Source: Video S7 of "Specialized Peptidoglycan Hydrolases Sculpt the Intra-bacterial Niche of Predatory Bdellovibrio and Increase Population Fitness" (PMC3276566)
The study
Bdellovibrio bacteriovorus is a small bacterium that preys on other Gram-negative bacteria by attaching to them and entering their periplasm. The authors study two predator genes, bd0816 and bd3459, related to cell wall (peptidoglycan) enzymes, by comparing wild-type and deletion-mutant predators on live prey.

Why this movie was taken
It is one of a set following single prey cells that have two predators attached to the outside. Here the predators are wild-type strain HD100 and the prey is E. coli K-12 MG1655. Predators and prey were mixed, incubated for 10 minutes at room temperature, then placed on a 1% agarose-Ca/HEPES pad. Single panel, greyscale phase contrast, 100x objective, no fluorescent marker. The methods give one image per minute; the movie plays at 7 frames per second, and some file frames are repeats. No clock is printed. Scale bar 2 µm.

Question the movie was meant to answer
When two predators are attached to the same prey cell, what becomes of each predator and of the prey cell over time?

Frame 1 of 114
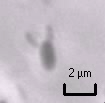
The system is a contest over one meal. A single *E. coli* cell, wrapped in outer membrane, thin peptidoglycan wall and inner membrane, has two wild-type *Bdellovibrio* on its surface. In other work, a predator attaches by its non-flagellated pole, with type IV pili implicated in entry. It then opens a small pore through the outer membrane and wall, squeezes into the periplasm and reseals the entry site. The prey usually rounds up into a bdelloplast, in which the predator digests the cytoplasm and grows as a filament. Bd0816 and Bd3459 are endopeptidases that cut the crosslinks stiffening the prey wall and round the prey (PMC4686830). Because these predators have both genes, the movie shows one example of what wild type does: whether one, both or neither enters, and whether the prey changes shape in step.

For now both predators are outside. One slender cell, about 1 µm long, stands end-on at the prey pole, and the other, curved, meets the shoulder nearby by its tip, though a faint gap there leaves its contact less certain. The prey is still an elongated, dense oval, about 1.9 by 0.9 µm, so it has not become a sphere; its short shape might reflect early wall softening or simply a short cell.

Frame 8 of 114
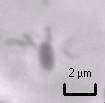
Both predators are still at the attachment stage, and neither has begun a visible entry. The end-on cell still shows about 1 µm of its body outside the prey pole, and the curved cell has not shortened. The curved cell also keeps its tip at the same place on the shoulder as the prey drifts slightly, which strengthens the case for real attachment despite the faint gap noted earlier. The prey keeps its length and width, so nothing yet shows its wall being softened into a sphere. Only a few distinct one-minute images make up this interval. In other work, predators often pause on the surface before entering, probably while committing to the prey and working locally on the outer membrane and wall, which phase contrast cannot resolve.

Other slender, curved cells appear near the prey and are gone or elsewhere in the next image, one now lying against the outer part of the curved predator. They are probably free-swimming *Bdellovibrio*, and none is clearly attached to the prey.

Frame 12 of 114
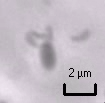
Both attached predators are still outside, and the prey is still an intact oval, so entry has not visibly begun. Only one new image falls in this interval, about a minute later by the stated imaging rate. The end-on cell still shows about 1 µm of its body beyond the prey pole, and the prey keeps its length and width, with no sign that its wall is yielding into a sphere. The curved predator again meets the same shoulder after a small shift of the prey, which supports a held contact at one pole while the rest of its body stays free to swing.

A slender body now bridges the outer end of the curved predator and the side of the end-on one. It is probably the extra cell that lay against the curved predator, or a new arrival, since the whole hooked outline looks too long for a single *Bdellovibrio*. It touches the other predators rather than clearly contacting the prey, so it does not yet count as a third attacker. Another curved cell nearby is probably a free swimmer.

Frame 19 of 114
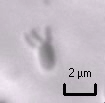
The two established predators still appear to be outside, while a third slender cell seems to have shifted from their side to the prey surface. Over two new images, about two minutes at the stated rate, the bridging body disappears and a slender cell lies beside the prey flank; then one points into the prey between the two predators. It is probably the same wandering *Bdellovibrio*, but could be a new arrival, and one image cannot tell brief contact from attachment.

The curved predator, now straighter, keeps its place at the shoulder, though the latest image again leaves a gap, so its hold is less secure than I suggested. The end-on cell still has about 1 µm outside, so it has not visibly entered.

The prey keeps its oval shape, with no rounding. Its flank facing the curved predator looks paler and the opposite side denser, which could hint at cytoplasm shifting, but a small focus change could do the same.

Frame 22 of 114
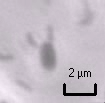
The third predator's contact proves brief: in the one new image, about a minute later, its body is gone from between the two established attackers. It most likely let go, because full entry usually takes longer than a minute and the prey shows no shape change. In other work, *Bdellovibrio* attachment begins with a reversible phase before a predator commits. Three slender cells now lie around the prey, and any of them could be the one that left.

The cell remaining at the shoulder best matches the curved predator in position and angle, though a swap cannot be excluded at this frame rate. Its inner tip tapers toward the prey with a faint link, so its hold looks somewhat firmer than in the last image. The end-on predator still has about 1 µm outside.

The prey stays oval and is now evenly dense, so the paler flank I noted was probably a focus effect, not shifting cytoplasm. Neither entry nor rounding has visibly begun.

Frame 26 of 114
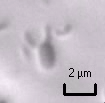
Both original predators remain outside, and the end-on cell now looks the more firmly docked. In the one new image, about a minute later by the stated rate, its inner end merges into the prey pole without a visible gap, while about 1 µm of its body still projects. That suits a tight pole-to-surface junction, though the sharper haloes show a focus change that could make the join look more continuous. It has not shortened measurably, so entry is not yet visible.

The curved predator keeps its place near the shoulder, but a bright strip separates it from the prey. The focus change may exaggerate this gap, so its hold again looks uncertain.

Loose cells have been rearranged around them: one now lies off the prey flank and a curved one beside the end-on predator, neither clearly attached. Their turnover, while the two originals stay put, favours anchoring of the originals. The prey remains oval; its uneven density is probably optical, not cytoplasmic change.

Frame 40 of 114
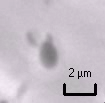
The end-on predator has begun to enter the prey, while the curved one stays outside. Over about four minutes at the stated rate, its projecting body shortens step by step from about 1 µm to about 0.5 µm, slowly at first and then by up to about 0.2 µm a minute, and its base stays joined to the prey pole. It leans a little toward the other predator midway, but the span from its free tip to the far prey pole also falls, from about 2.5 to 2.1 µm. The steady, one-way loss favours passage through a pore into the periplasm over tilting out of focus. The pull may come partly from pili, with local enzymes opening the wall, but neither can be seen here.

The prey broadens in each new image, by 0.1–0.2 µm in all, and becomes more egg-shaped as the predator goes in. That fits early wall softening, probably by secreted peptidoglycan enzymes such as Bd0816 and Bd3459, plus the incoming predator's volume. Focus changes make the exact gain uncertain, but its steady direction suggests that rounding has started together with entry.

The curved predator keeps its length and angle near the shoulder, with at most a faint link at its inner tip. The loose cells come and go without joining the prey.

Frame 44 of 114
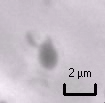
The end-on predator keeps moving into the prey. In the one new image, about a minute later at the stated rate, its exposed body drops from about 0.5 µm to roughly 0.4 µm and is now a short cone broadening into the prey pole. Continued loss in the same direction strengthens the entry reading, and the step is similar in pace to the earlier ones, as expected of a cell squeezing gradually through a tight pore. The part already inside cannot be told apart from the dense prey cytoplasm.

The prey shoulder looks slightly broader, which again fits a wall loosening around the incoming cell, but the gain is near the limit of blur and the prey is still egg-shaped.

The curved predator now has a clearer thin link from its inner tip to the shoulder, so it is probably still anchored there despite the gaps I noted earlier. The broadening prey has also brought its shoulder nearer, so the clearer link need not mean that this predator has moved inward. Its body has not shortened, so it is attached without visibly entering, while its rival is more than halfway in.

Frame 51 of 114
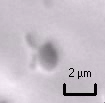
The end-on predator is now almost completely inside the prey. Over two new images, about two minutes at the stated rate, its exposed stub shrinks to a low cone and then to little more than a blunt point on the prey pole. Counting from the first shortening, passage has taken roughly seven minutes, with no sign of backing out. The pole where it entered now looks denser than the far end, which may be the predator lying in the periplasm beside compacted prey cytoplasm, although focus has shifted and phase contrast cannot separate the two.

The prey is now about 1.1–1.2 µm wide, against 0.9 µm at the start, but is still egg-shaped. This fits partial wall softening as the predator enters, with rounding incomplete.

The curved predator keeps its length and its place at the shoulder; its thin link is visible first, then fainter. It therefore remains outside, probably attached. A loose slender cell appears near the prey's far pole, and one then lies beside the flank, without clear attachment.

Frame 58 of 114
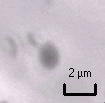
The first predator now appears to be wholly inside, so the prey has become an occupied, partly rounded bdelloplast. Over two new images, about two minutes at the stated rate, the blunt point at the entry pole flattens into a smooth contour, and no part of that predator projects. About nine minutes have passed since it first shortened. The prey is now roughly 1.7 by 1.2 µm, so it is a broad oval rather than a sphere, as expected if its wall has been loosened but still holds. The pore has probably been resealed, though this cannot be seen; its density gives no sign of lysis.

Another slender cell briefly stands between the pole and the curved predator, then is gone. It lies beside the entry point, so it is probably a passing *Bdellovibrio* rather than the first predator backing out.

The curved predator stays outside at the shoulder, with a faint link. It looks slightly shorter and thinner, but softer focus could explain that, so this is not yet evidence of entry.

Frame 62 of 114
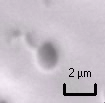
The bdelloplast holds its state, with the first predator still apparently inside and the second still outside. In the one new image, about a minute later at the stated rate, the entry pole stays smooth with nothing projecting, which supports complete entry over a body briefly tilted out of focus. The prey remains a broad oval of about 1.7 by 1.3 µm, so its softened wall still holds a shape short of a sphere.

The curved predator again measures about 1 µm and its inner end meets the shoulder almost without a gap. The thinning I noted last time was therefore probably focus, and this cell is not entering. It probably remains anchored there. The entry-pole half of the prey is denser than the far end, which could be the predator beside compacted cytoplasm, but the lopsided halo shows a focus change that could also cause this.

A loose cell now lies near the outer end of the curved predator, away from the prey.

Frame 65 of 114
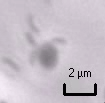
The occupied bdelloplast persists with the second predator still outside, while several loose *Bdellovibrio* crowd around it. In the one new image, about a minute later at the stated rate, the curved predator still shows about 1 µm of its body and points into the same shoulder, so it has neither left nor begun to enter. In other work, the prey rounding driven by Bd0816 and Bd3459 acts as an occupancy signal that discourages later arrivals (PMC4686830), but these frames cannot show whether that or slow commitment holds this cell back.

The bdelloplast looks slightly rounder, about 1.7 by 1.2 µm, but its edge is softer, so further rounding is unproven. The denser half at the entry pole is no longer apparent, so that pattern was probably focus rather than the predator beside compacted cytoplasm.

A slender cell now lies near the entry pole, and a faint body lies along the flank. Both are probably passing swimmers, with other loose cells nearby; emergence of the first predator is less likely, because the newcomers appear together and the bdelloplast stays dense.

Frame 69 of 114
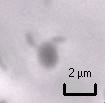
The bdelloplast stays occupied and intact, and most of the crowd around it has moved on. In the one new image, about a minute later at the stated rate, it is still evenly dense and about 1.7 by 1.2 to 1.3 µm, so its wall holds a broad oval with no sign of lysis or further rounding.

The curved predator keeps its angle and points into the same shoulder through a faint tapered link. This suits continued polar anchoring without entry, since its slight apparent shortening is within the blur.

The faint body along the flank and the cell near the curved predator's outer end are gone, as expected of free swimmers.

The slender cell on the other side of the entry pole, however, remains, with its inner end now touching or overlapping the prey edge. I called it a passing swimmer too readily; it may be a new reversible attachment. Re-emergence of the first predator cannot be excluded, but seems less likely with the bdelloplast unchanged.

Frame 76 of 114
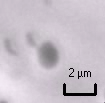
The bdelloplast remains occupied and has one lasting outside attacker, because the slender cell touching its entry pole has left. In the first of two new images, about two minutes in all at the stated rate, that cell is gone, and the entry pole is smooth. It had appeared in only two successive images, so it probably made a brief, reversible contact. A full entry between images would be far faster than the first predator's roughly nine minutes. The departure of a re-emerged first predator is not strictly excluded, but the bdelloplast keeps its density and size, about 1.7 by 1.3 µm.

The curved predator, by contrast, still points into the same shoulder through a faint taper, with close to 1 µm of body exposed. Its persistence while others come and go favours anchoring at one pole, but it is making no visible progress inward.

A curved loose cell now lies beyond it, separate from the prey, and is probably another free *Bdellovibrio*.

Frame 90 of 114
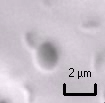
The bdelloplast stays occupied and its second attacker stays outside. Over four new images, about four minutes at the stated rate, it remains dense and about 1.7 by 1.3 µm, with no sign of lysis or further rounding. In other work, growth of the predator inside takes hours, so little visible change is expected this early.

The curved predator keeps pointing into the same shoulder with roughly 1 µm exposed. About nine minutes have passed since the first predator disappeared inside, as long as that entry took, yet this cell has not advanced. That makes a merely slower entry less likely and favours a stall, perhaps because the first predator has altered the prey wall or envelope, though neither can be seen.

Two curved loose cells appear in one image, one near the entry pole and one at or near the lower flank, away from the entry pole. Both are gone in the next, so any contact was probably brief and reversible. The side-lit look of the latest image reflects focus, not cytoplasm shifting.

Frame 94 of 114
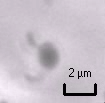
The bdelloplast and its outside attacker are unchanged in the one new image, about a minute later at the stated rate. The bdelloplast is still a broad oval, about 1.7 by 1.3 µm, with a smooth entry pole. It is evenly dense now that the side-lit look has gone, which confirms that look was focus. Its retained density argues against lysis, so the first predator probably remains enclosed with the prey contents, though it cannot be seen directly.

The curved predator still exposes about 1 µm, and its inner end tapers into the shoulder through the same thin link as before. A lasting link suits a polar anchor, so its failure to advance is more likely a block or stall after docking than a loss of contact, although blur between two close cells could mimic a link.

Two loose cells farther out have disappeared, and a faint curved one now lies off the far pole with a clear gap. It is probably another free-swimming *Bdellovibrio*, not a new attacker.

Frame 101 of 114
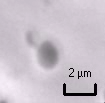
The bdelloplast stays occupied and its second attacker stays outside. Over two new images, about two minutes at the stated rate, the bdelloplast remains a smooth, dense oval of about 1.7 by 1.3 µm. Its wall therefore still holds well short of a sphere, with no sign of lysis or of the first predator re-emerging. The denser flank facing away from the curved predator resembles the earlier side-lit look and is probably focus, not cytoplasm moving.

The curved predator's outer part looks slightly more upright, while its inner end stays at the same shoulder through a faint taper. The tilt is only a few degrees and comes with the focus change, so it is weak evidence for swinging about an anchor; the unchanged position of the inner end is the better sign that one pole is held. About 1 µm of its body is still exposed some twelve minutes after the first predator disappeared inside, longer than that entry took, so a stall or exclusion remains the best reading, though its cause is hidden.

The loose cell off the far pole is gone by the first new image, which supports calling it a free swimmer.

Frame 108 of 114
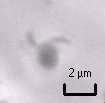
The occupied bdelloplast draws another visitor while its long-standing outside attacker still makes no headway. Over two new images, about two minutes at the stated rate, a loose slender cell first lies off the far-pole side. In the next it is gone, and a curved cell arches away from the entry pole with its inner end near or touching the edge. They may be the same free *Bdellovibrio*, now probing the surface, but one image cannot show attachment. Re-emergence of the first predator is less likely, because the bdelloplast keeps its bulk at about 1.7 by 1.3 µm; its paler, blurred entry pole fits the softer focus better than loss of contents.

The original curved predator still exposes about 1 µm, and its inner end keeps the same faint link to the shoulder. Some fourteen minutes after its rival disappeared inside, it remains probably anchored but stalled. The denser flank noted last time has evened out, which supports focus over moving cytoplasm.

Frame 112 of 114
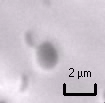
The bdelloplast is still occupied and has shed its latest visitor, so near the movie's end one predator is inside and one is outside. In the one new image, about a minute later at the stated rate, the cell arching from the entry pole is gone, so its contact was probably a brief probe. A slender cell beyond the far pole may be the same swimmer. The entry pole is smooth and dense again, so its earlier paleness was focus, and the retained bulk, about 1.7 by 1.3 µm, argues against lysis or re-emergence.

The original curved predator still exposes about 1 µm some fifteen minutes after its rival disappeared inside. Its inner end remains joined by only a faint taper, with no clear change in distance, so its grip remains inferred. Partial rounding accompanied the first entry, and in wild type this probably reflects Bd0816 and Bd3459 loosening the wall. Failure of the second cell to enter is consistent with such a change, but this movie alone cannot show that these enzymes cause it.

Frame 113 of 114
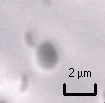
The bdelloplast and its outside attacker show no change here. This frame appears to repeat the same one-minute image, so it adds no new time and cannot count as further evidence that the second predator has stalled.

The state the movie leaves is one *Bdellovibrio* apparently enclosed in a dense, broad-oval bdelloplast and the curved one still outside, pointing at the shoulder with about 1 µm exposed and only a faint taper joining it to the prey. The first predator's entry took about nine minutes and came with partial rounding of the prey, after which the second made no visible advance for some fifteen minutes. This fits an invaded prey becoming hard to enter, probably through changes to its wall, but a second predator that never docked firmly would look similar. Whether Bd0816 and Bd3459 are responsible needs the comparison with the deletion mutants.

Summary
Bdellovibrio* feeds by attaching to another bacterium, passing through its outer membrane and wall, and living in its periplasm. Here two wild-type predators began outside one oval *E. coli*, about 1.9 by 0.9 µm. At the stated one image per minute, neither moved measurably inward for about eight minutes. The end-on predator's exposed body then shortened steadily from about 1 µm and vanished eight to nine minutes later, about 17 minutes into the movie. As it entered, the prey broadened and shortened a little, to about 1.7 by 1.3 µm, then held that shape as a partly rounded bdelloplast. This fits wall softening, probably by Bd0816 and Bd3459, which round prey in other work (PMC4686830), plus the space taken by the predator. The curved predator stayed at the shoulder for the remaining fifteen minutes or so without shortening. Other slender cells, probably free predators, came and went. The bdelloplast stayed dense, without visible lysis; growth of the enclosed predator was not seen.

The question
The end-on predator entered, the curved one remained outside, and the prey became an intact, broader bdelloplast occupied by one predator. Frames 1 and 26 show both predators outside, frames 40–51 show entry under way, frame 58 shows it apparently complete, and frames 62, 90 and 113 show the second still outside. The movie answers what became of each cell clearly within its half hour, although the inner predator cannot be seen directly. It answers why only partly. In other work, rounding by Bd0816 and Bd3459 acts as an occupancy signal that discourages second entries (PMC4686830), which could apply here, but weak docking or slow commitment would look similar. Exclusion is not absolute: in another wild-type movie of this study (Video S9), a second predator begins to enter an already rounded, occupied prey within a few minutes. Nor does one success out of two by itself point to these enzymes, because a pair of double mutants can also end that way without rounding the prey (Video S10). Their role needs counts over many cells.

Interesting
First, the prey widened by about a third while shortening by only 10–15%, so its estimated volume rose by roughly half, more than one slender predator would add. A single-predator wild-type movie (Video S1) shows a similar change, from about 2.4 by 1.0 to 1.9 by 1.4 µm, while an uninvaded neighbour keeps its shape, so focus alone is an unlikely cause. Water uptake or periplasmic expansion could explain it, but the volume assumes a cell that is round in cross-section. Membrane and periplasmic markers with three-dimensional imaging would test it.

Second, the curved predator kept its place for half an hour despite a faint gap, which narrowed as the prey broadened toward it. A flexible tether, perhaps pili, might hold it. I am moderately sure it was held but unsure how; adhesion to the agarose is possible. Cryo-electron tomography, labelled pili or gentle flow could distinguish these.

Third, other slender cells touched or approached the prey but were gone within one or two images, both before and after entry. These could be reversible sampling contacts, but identities and true attachment are uncertain. Fluorescent predators filmed every few seconds on empty and occupied prey would show whether occupancy shortens contact.

